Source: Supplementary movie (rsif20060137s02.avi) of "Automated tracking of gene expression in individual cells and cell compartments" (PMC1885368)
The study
The authors present CellTracker, software that outlines cells and nuclei in time-lapse fluorescence images and measures tagged proteins in each compartment. They test it on living cultured SK-N-AS cells carrying a tagged NF-κB subunit.

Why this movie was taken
It is the test sequence for the software. Cells were co-transfected with p65-DsRed (red; the p65/RelA subunit of NF-κB) and enhanced green fluorescent protein (green), then stimulated with TNFα and imaged on a confocal microscope with a 40× objective at 37 °C. No nuclear or cytoplasmic dye was added. Single panel: red and green are overlaid on what appears to be a grey transmitted-light image, so overlap looks yellow to orange. Magenta lines are the software's cell boundaries and blue ellipses its nuclear boundaries; both are drawn, not fluorescence. Three cells are numbered 1 to 3 in the first frame. The observation period is 480 min over 138 frames; no clock or scale bar is visible in the two frames checked, and the exact moment of TNFα addition is not stated.

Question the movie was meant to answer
Where is p65-DsRed in each cell over time after TNFα, and how well do the automatic outlines follow the cells and nuclei?

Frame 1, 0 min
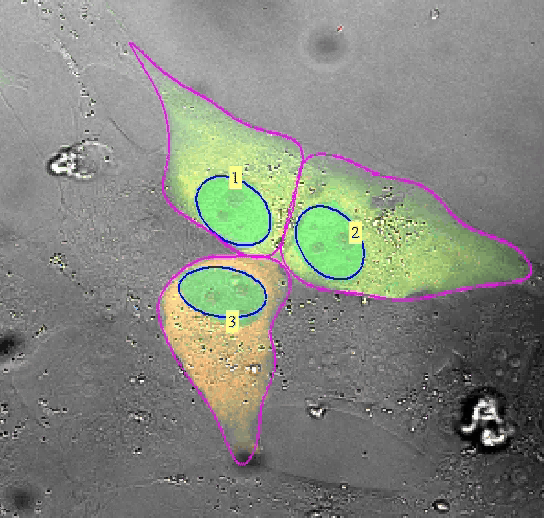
These three SK-N-AS neuroblastoma cells are holding their NF-κB in the cytoplasm, the resting arrangement that TNFα is meant to disturb. In each cell p65-DsRed fills the cytoplasm and is nearly absent from the nucleus, where EGFP dominates. EGFP is small and inert, so it enters both compartments and marks the whole cell; the few dim spots inside the nuclei are probably nucleoli, which partly exclude it.

From other work, IκB proteins bind p65 dimers, masking their import signal and favouring export. TNFα activates the IKK kinase, IκBα is degraded, and freed p65 enters the nucleus to switch on genes. One of these encodes IκBα, which returns p65 to the cytoplasm and can produce repeated nuclear pulses. The experiment asks when, and how far, p65 moves in each cell.

The cytoplasmic retention here suggests little pathway activation so far, so TNFα is either not yet added or only just added. Cell 3 has a higher p65-DsRed to EGFP ratio than cells 1 and 2, probably from uneven transfection; extra p65 could alter its IκB balance and timing. Its nucleus extends slightly beyond the software's ellipse, so a rim of nucleus would be counted as cytoplasm.

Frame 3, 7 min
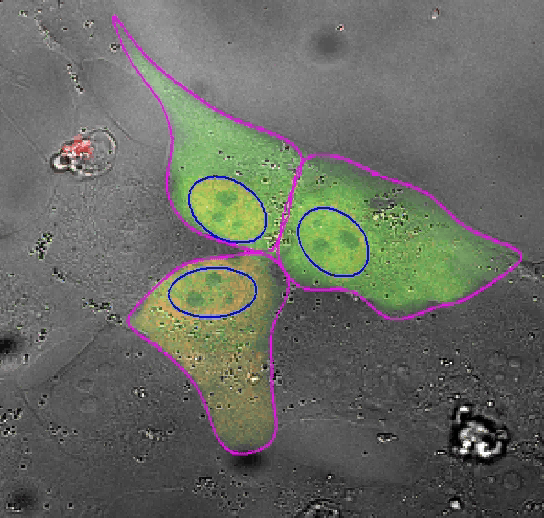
All three cells are releasing NF-κB into their nuclei, so the TNFα signal has arrived. At 4 min p65-DsRed was still cytoplasmic; by 7 min it has entered each nucleus while the cytoplasm loses it. This reciprocal change points to import of existing p65, since new DsRed takes hours to mature. EGFP stays in both compartments, so the nuclear envelope has not simply become leaky. IKK has probably triggered IκBα destruction, exposing p65's import signal. The dark nuclear spots exclude both proteins, supporting their identity as nucleoli.

The cells are not in step. Cell 1 has lost more than half of its cytoplasmic p65, cell 2 rather less, and cell 3 keeps substantial p65 there. Cell 3's larger p65 pool may take longer to release or import, or stay partly bound to remaining IκB.

Entry is still under way: EGFP remains clearly stronger than p65 in the nuclei of cells 1 and 2, and p65 persists in every cytoplasm. In other work, import usually takes some 10 to 30 minutes, so seeing it begin within one frame step and remain unfinished is compatible with ordinary import.

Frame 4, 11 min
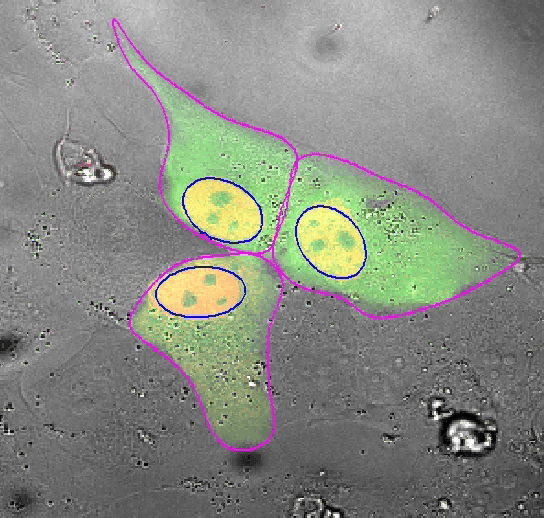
All three cells are still loading NF-κB into their nuclei, and cell 3 is catching up. Its cytoplasm has lost much of its p65-DsRed while its nucleus has gained strongly, so its large pool was mostly delayed rather than permanently held back. Some p65 remains near its nucleus and toward the far end of the cell, perhaps still bound to IκB. The nuclei of cells 1 and 2 have also gained p65 relative to EGFP, so the rise is not just the brighter display in this frame; cell 2's nuclear p65 more than doubles in this step. Import is probably outpacing export because IκBα is still scarce.

Cell 3's nuclear p65 now reaches the top of the display range, so any further loading there cannot be seen, and only its cytoplasm can report the rest of the shift.

The nucleoli stand out more sharply as p65 fills the nucleoplasm around them. The ellipse misses a p65-rich edge of cell 3's nucleus, so its nuclear total would be underestimated.

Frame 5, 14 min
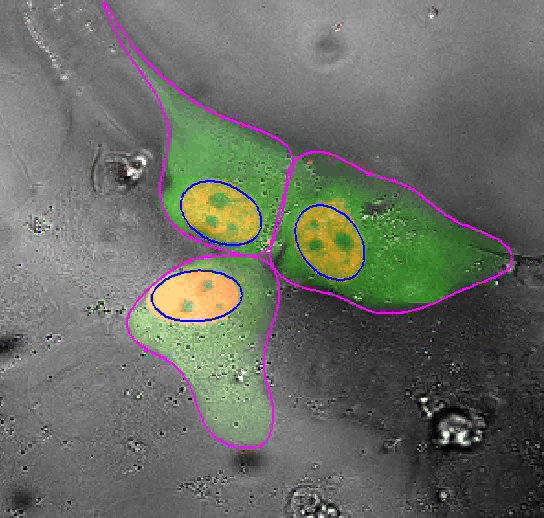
Cell 3 is now finishing the shift the other two cells made earlier. Its cytoplasm, including the far end where p65-DsRed lingered at 11 min, now shows mostly EGFP, while its nucleus stays strongly loaded with p65. The late-clearing pool was therefore still releasable, so incomplete IκBα breakdown or limited import capacity probably slowed it. This argues against a stable, IKK-resistant fraction of any size.

In the other two cells p65 remains concentrated in the nuclei, with little left in the cytoplasm. The darker transmitted-light background dims both cells, but against that background their nuclear p65 has still risen by roughly a tenth to a fifth since 11 min while EGFP is unchanged. Loading has therefore slowed sharply and both are probably near their peak. No cell shows p65 returning to the cytoplasm. Newly made IκBα probably has not built up enough to drive export, since its gene must first be transcribed and translated.

The broad cell's p65-rich nucleus bulges past the software's ellipse, so that part would be scored as cytoplasm.

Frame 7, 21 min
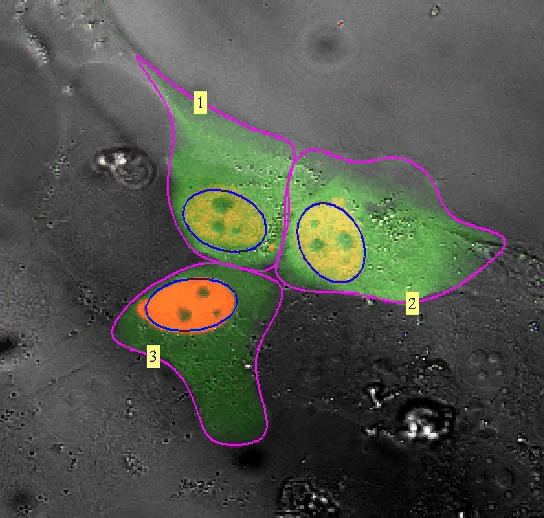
Cell 1 is already starting to lose NF-κB from its nucleus, while cells 2 and 3 are still close to full loading. By 21 min cell 1's nuclear p65-DsRed, measured against EGFP, is about a fifth lower than at 14 min; cell 2's is only slightly lower. The cytoplasm remains mostly EGFP in all three, so no returning p65 is visible yet, as expected if a small loss spreads through a larger volume. Resynthesised IκBα is probably just beginning to tip cell 1 from net import toward net export.

Cell 3's nucleus looks more intense and its cytoplasm darker, but these shifts track the transmitted-light background and do not show p65 moving. Its nuclear p65 is at the top of the display range, so small changes there are hidden. With the haze reduced, its cytoplasm shows little p65 even at its far end, supporting nearly complete release.

Cell 3's broad end spreads outward, away from its neighbours, and its nucleus shifts the same way; the ellipse now misses a p65-rich nuclear edge. Cell 2's outline bulges around a region with little EGFP, either a thin protrusion or a boundary error. Cell 1's outline shortens along its process, but a faint strand continues beyond it, so this is probably lost tracking rather than full retraction.

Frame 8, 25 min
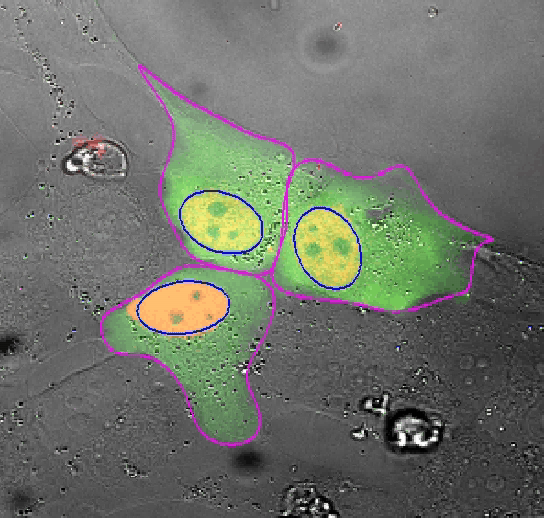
Cells 1 and 2 have both begun to release NF-κB from their nuclei, although most of it is still there. Relative to EGFP, nuclear p65-DsRed is about a fifth below its 14 min level in each cell. Cell 1's cytoplasm, next to the nucleus, has started to gain p65, so this is early export rather than loss of protein. Resynthesised IκBα has probably reached the nucleus and begun to pull p65 off DNA, though not yet fast enough to clear it.

Cell 3 shows no return: its cytoplasm is still mostly EGFP, and the paler nucleus and brighter cytoplasm follow the lighter transmitted-light background. Its nuclear p65 is at the top of the display range, which would hide an early, small loss.

Cell 3 keeps spreading at its broad end, away from its neighbours, and its nucleus moves the same way, supporting slow migration or reshaping. The ellipse still misses the nuclear edge on that side.

Cell 2's outline is now tighter around its EGFP-poor margins. Fine strands continue beyond its tapered end, so the cell may be pulling back and leaving retraction fibres, though redrawing by the software could explain part of the change.

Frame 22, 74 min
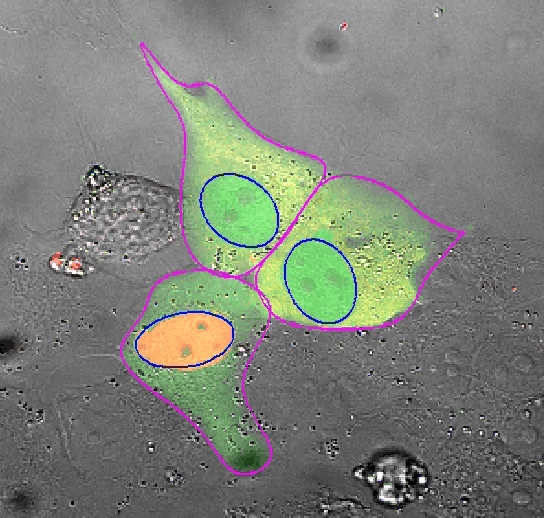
Cells 1 and 2 have sent NF-κB back to the cytoplasm, ending their first nuclear pulse, while cell 3 has not. The loss that had begun by 25 min speeds up: cell 1's nucleus has lost about half its p65-DsRed by 32 min and nearly all by 42, and cell 2 follows some minutes later, clear by about 46. The cytoplasm gains p65 as the nucleus loses it, so p65 is exported rather than bleached or degraded; it then stays out to about 70 min. Resynthesised IκBα has probably entered the nucleus, stripped p65 from DNA and carried it out through CRM1, the route known from other work.

Cell 3 keeps its nucleus loaded and its cytoplasm poor in p65. Display saturation could hide a small nuclear loss, but the cytoplasm shows no gain. Its larger p65 pool probably exceeds the IκBα made so far.

Cell 2 draws in its far end. Cell 3's sideways spreading did not persist: its narrow end extends and its nucleus shifts that way. An unlabelled neighbour of cell 1 has become compact by 74 min, perhaps rounding for mitosis or from stress.

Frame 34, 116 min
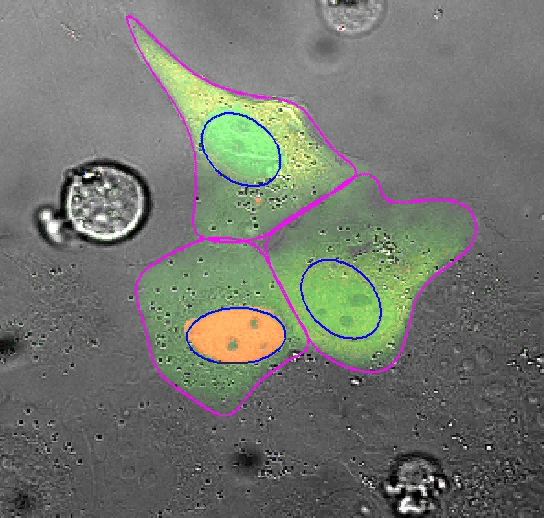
Cells 1 and 2 let some NF-κB back into their nuclei, a weaker second pulse, while cell 3 remains loaded. Cell 2 gives the clearer case: p65-DsRed rises in its nucleus from about 84 min, peaks near 98 at roughly 40% of the first pulse while its cytoplasm loses p65, and about a third of the first level is still there at 116. Dark nucleoli stand out within the p65-filled nucleoplasm, so this is entry and not overlying cytoplasm. Cell 1 starts earlier, from about 77 min, reaches about a quarter of its first pulse and is nearly clear by 112. Between 91 and 105 min its nuclear EGFP falls to the cytoplasmic level too, so part of the mixing then is probably the nucleus leaving focus.

Continued TNFα signalling probably degrades the resynthesised IκBα, releasing p65 until new IκBα accumulates. Cell 2's peaks lie about 84 min apart, within the 80 to 140 min periods published for single SK-N-AS cells (PMC4935804).

Cell 3's nucleus shows no visible loss and its cytoplasm no gain, so export still fails to win there.

Cell 3 withdraws its narrow end and broadens beside cell 2, so its earlier extension was temporary. Cell 1 lengthens its process, and its nucleus moves that way. The unlabelled neighbour is spherical from 81 min but has not divided, leaving mitosis or detachment unresolved.

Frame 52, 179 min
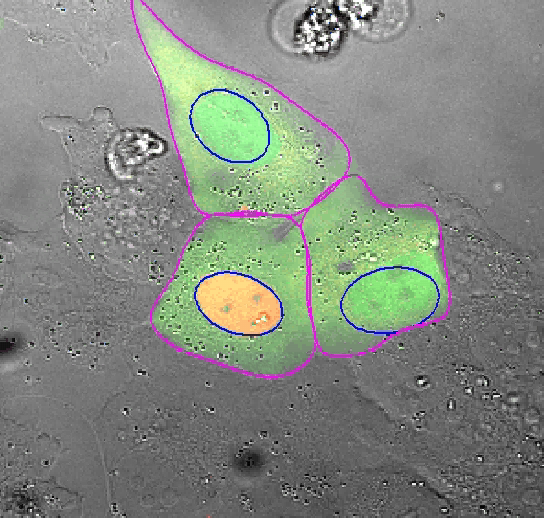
Cells 1 and 2 are now pulsing NF-κB independently of each other. Cell 2 ends its second pulse, its nucleus clearing by about 133 min. Cell 1, clear at about 120 min, takes p65-DsRed into its nucleus a third time: p65 rises from about 136 min, peaks near 145 at about a quarter of its first pulse and is gone by 164. EGFP stays concentrated in that nucleus and the nucleoli stay p65-poor, so this is entry and not overlying cytoplasm. Cell 2 then begins its own faint third rise from about 168 min. Renewed IκBα breakdown and resynthesis probably drive these small pulses, each cell on its own timing.

Cell 3 still retains p65 in its nucleus. From 147 min the nucleus looks paler, but the background and EGFP signal also brighten, and its cytoplasm gains only a trace of p65 relative to EGFP, so this is not evidence of export.

Cell 2 withdraws its lateral arm as its nucleus moves toward that side; its outline now cuts slightly inside the nuclear ellipse, an impossible boundary.

The rounded neighbour cleaves into two spheres by 123 min, which bleb from 126. They then merge into one granular mass by about 147 and flatten from about 154 with ruffled edges. This was mitosis and not death or detachment, but separate daughters are not resolved, so they may lie tightly together or cytokinesis may have failed.

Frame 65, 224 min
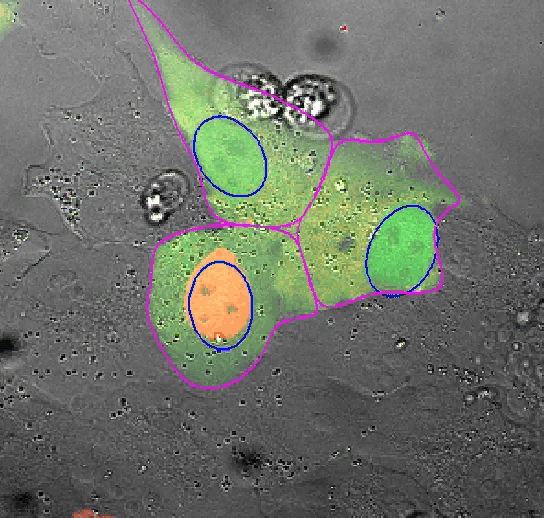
Cells 1 and 2 keep making small nuclear NF-κB pulses, out of step with each other. Cell 2's third peaks near 182 min at about 15% of its first pulse and is over by about 206, roughly 84 min after its second, so its rhythm holds while its amplitude shrinks. Cell 1's nucleus stays clear until about 203 min, then p65-DsRed climbs to a similarly small level by 224, its fourth entry. IκBα is probably restraining most p65, with brief lapses as signalling degrades it. Cell 2's cytoplasm grows richer in p65 relative to EGFP, although its nucleus had little to export, so new or maturing p65-DsRed is a likelier source.

Cell 3 stays loaded. Its nucleus turns deep again at 186 min under a darker background, supporting the view that its earlier paling was not export. From about 193 min a p65-rich patch appears at its border with cell 2. Soluble p65 should spread quickly through the cytoplasm, so this is probably cell 2 overlapping cell 3 and outlined wrongly, not returning p65.

Cell 3's nucleus rotates by some 60 to 70°, its nucleoli turning together, probably under cytoskeletal forces. Cell 2 spreads toward cell 1's side and its nucleus shifts that way. A rounded, blebbing pair drifts over cell 1, so it is at most loosely attached.

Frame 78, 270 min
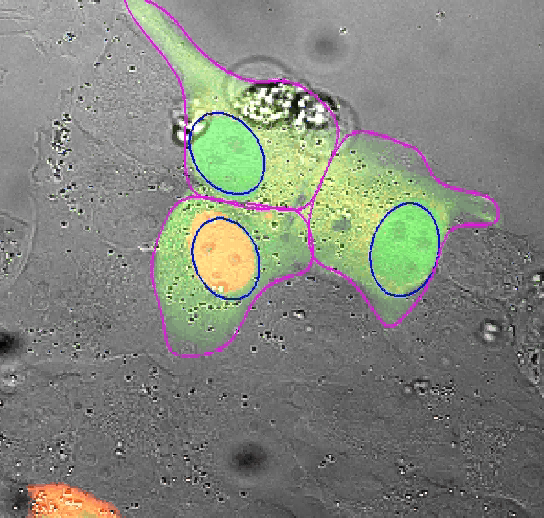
Cell 1 completes its small fourth NF-κB pulse, its nucleus clear of p65-DsRed again by about 241 min, and cell 2 shows only a faint rise from about 255 min, near a tenth of its first pulse. Cell 2's successive peaks keep a spacing of about 84 min while shrinking, a damped oscillation probably set by repeated IκBα loss and resynthesis. p65 rises relative to EGFP in cell 1's cytoplasm, as it did earlier in cell 2. With little nuclear p65 to export, new or maturing p65-DsRed is the likelier source.

Cell 3's nucleus stays loaded, at the top of the display range. Its cytoplasm is now gaining p65: relative to EGFP it holds about twice as much as in the first two hours, also on the side away from cell 2. The nucleoli, p65-poor before, are filling toward the same ceiling. A rise in both compartments fits more p65 in the cell better than net export.

The p65-rich patch gains a sharp edge by 231 min and is gone by 256 as cell 2 withdraws, supporting overlap. A very p65-rich cell at the field edge has bright cytoplasm and, at 256 min, what may be an EGFP-dominated nucleus. If so, high p65 alone does not explain cell 3's retention; its IκBα feedback may be impaired.

Cell 3 and its nucleus shift toward cell 1, whose border recedes. Cell 2 extends an arm away from its neighbours, probably by protrusion at its free edge.

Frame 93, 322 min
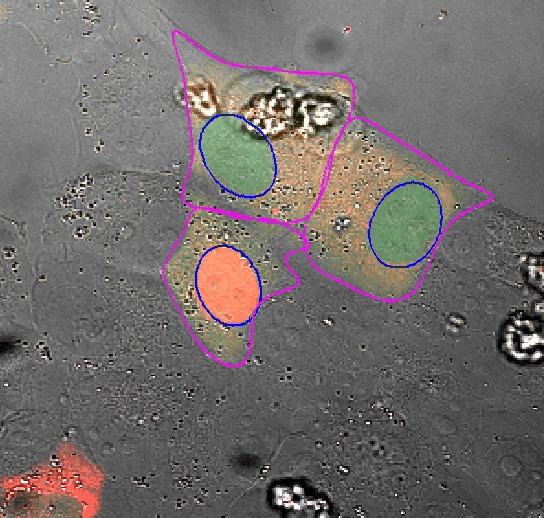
Cell 1 makes another transient nuclear entry of NF-κB, its fifth: p65-DsRed rises from about 280 min, peaks near 292 at about a fifth of its first pulse and is gone by 308. EGFP stays concentrated in the nucleus and the nucleoli stay p65-poor, so this is p65 inside the nucleus. Cell 2's faint rise fades by 283 min and its nucleus then stays clear. The feedback loop is thus still cycling in cell 1 after nearly five hours, probably because TNFα signalling continues. By 322 min both cells hold p65 in the cytoplasm. The abrupt EGFP dimming in all three cells between 315 and 322 min is almost certainly an acquisition or display change, not protein loss.

Cell 3's nucleus stays heavily loaded. Its redder look at 322 min follows the same EGFP drop, so it does not show new import. Its cytoplasm is still poorer in p65 than its neighbours' but keeps the gain it made after about 230 min. The very p65-rich cell at the field edge now shows a p65-poor region, probably its nucleus, strengthening the case that high p65 alone does not cause retention.

Cell 1 progressively shortens its long process and broadens. Cell 2 fills out beside its retracting tail. Cell 3 and its nucleus move away from cell 1 after about 294 min, reversing their earlier drift, while its contact with cell 2 narrows, probably as adhesion and traction shift.

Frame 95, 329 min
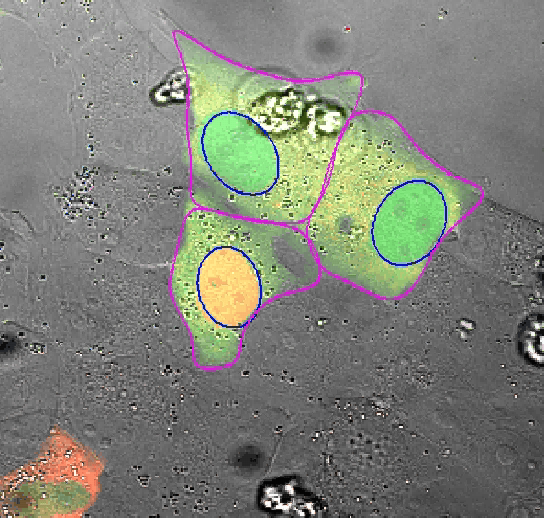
Cells 1 and 2 are still holding NF-κB in the cytoplasm and cell 3 is still holding it in the nucleus, so the two response states are stable over these 7 minutes. EGFP returns to its former strength by 326 min in all three cells and in the p65-rich cell at the field edge. That is too fast and too synchronous for new protein, and confirms the 322 min dimming was an imaging change. Cell 3's nucleus looks less p65-dominated for the same reason, not from export.

The edge cell's p65-poor region now shows clear EGFP, strengthening its identity as a nucleus and showing again that abundant p65 can be kept out.

Cell 3 rapidly fills the notch facing cell 2 and broadens their contact, reversing the earlier narrowing, probably by actin-driven spreading. Its other side draws in. The spreading region encloses an EGFP-poor oval, perhaps a vacuole or a gap surrounded by cytoplasm; the software counts it as cell 3's cytoplasm.

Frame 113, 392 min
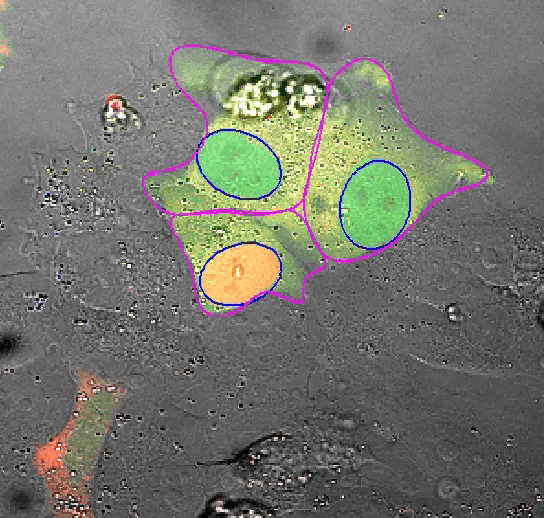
Cell 1 sends NF-κB into its nucleus again, its strongest entry since the first pulse: p65-DsRed rises from about 336 min, peaks near 355 at about a third of the first pulse and is gone by 374. EGFP dips somewhat in both cells near the peak, so focus contributes, but dark nucleoli stand out within cell 1's p65-filled nucleoplasm, and overlying cytoplasm would blur them. Cell 2 shows only a faint rise over the same period. So cell 1's response is not fading steadily, perhaps because its IKK signalling or IκBα level recovers between pulses. The p65-rich edge cell, now largely in view, has a p65-poor nucleus, so the contrast with cell 3 holds.

Cell 3 keeps its nucleus loaded, and its cytoplasm goes on gaining p65 relative to EGFP, approaching its neighbours' level by about 390 min. Because its nucleus is at the display ceiling, export cannot be separated from newly made or maturing p65.

Cell 3's nucleus turns roughly a quarter circle as its narrow end withdraws, probably driven by cytoskeletal forces. Its EGFP-poor oval opens outward as a notch by 340 min, so it was probably a gap rather than a vacuole. Cell 1 shortens its process and sends out a side lobe.

An unlabelled cell divides: it is round by 361 min and forms two rounded daughters by 382, which flatten by 392. TNFα therefore has not blocked division in this culture.

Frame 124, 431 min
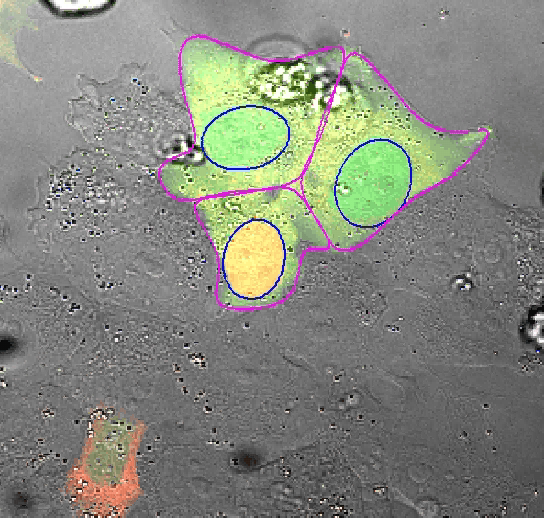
Cell 1 lets NF-κB into its nucleus once more, about 65 min after its previous peak. p65-DsRed rises there from about 402 min, is highest near 420 at about a quarter of the first pulse, and is falling by 431; cell 2 shows a much smaller rise at the same time. EGFP weakens from 395 to 416 min and recovers by 420 in all three cells, and in the p65-rich edge cell too, which points to focus or display. It exaggerates the mixed look, but the nuclear p65 stays after EGFP recovers, so the entry itself is real. The IκBα loop is probably still cycling at seven hours.

Cell 3 still keeps p65 in its nucleus. That nucleus is less p65-dominated at 431 min, but EGFP is brighter and p65 is at the display ceiling, so export is not shown. Its cytoplasm keeps the p65 it has gained.

Cell 3's nucleus turns back, by roughly 60°, its long axis now running along the cell as the cell's sides draw in, probably through cytoskeletal forces. The p65-rich edge cell shortens and broadens, its nucleus still p65-poor.

The granular rounded pair drifts toward the border between cells 1 and 2 without spreading, and a clear bleb-like bulge lies beside it at 431 min; it is probably dying cells resting on top. Cell 2's pointed tip remains even when its outline cuts it off at 406 min, so that is not retraction.

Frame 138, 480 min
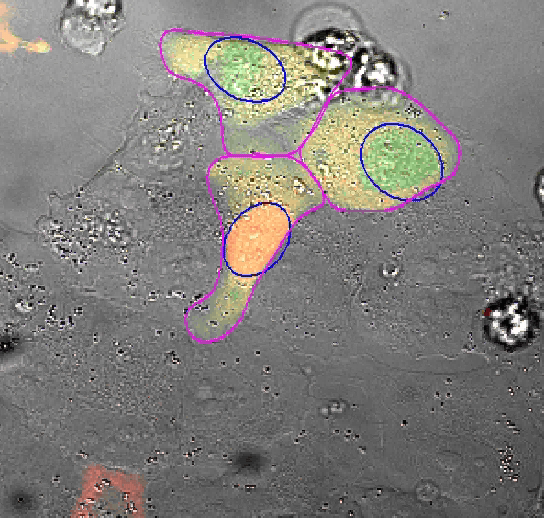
All three cells finish the movie with most NF-κB where it has been for hours: p65-DsRed is mainly cytoplasmic in cells 1 and 2 and concentrated in cell 3's nucleus. Cell 1's latest nuclear entry ends by about 441 min; slight p65 reappears after 450, but debris over the cell and an ellipse sliding onto cytoplasm make it hard to judge. The redder look from 476 min follows simultaneous EGFP dimming, so it shows neither import nor new p65.

Cell 3's cytoplasm does hold more p65. Between 455 and 472 min, with EGFP still steady, its p65 to EGFP ratio matches the cytoplasm of cells 1 and 2. Its nucleus remains at the display ceiling, so late export is unproven and new or maturing p65 is as likely. Feedback by IκBα probably restrains p65 in cells 1 and 2; why cell 3 escapes it remains unresolved.

Cell 1 protrudes away from cell 3 from about 459 min, and its nucleus follows, leaving the ellipse partly over cytoplasm by 469. Its side lobe withdraws, and an EGFP-poor zone toward cell 3 suggests thinning or separation. Cell 3 extends a process that grows from about 448 min and ends club-shaped. Cell 2 rounds up at its tip by 480 min, probably by retraction. The granular pair moves off cell 1 still rounded, with an enlarging bleb, supporting dying cells.

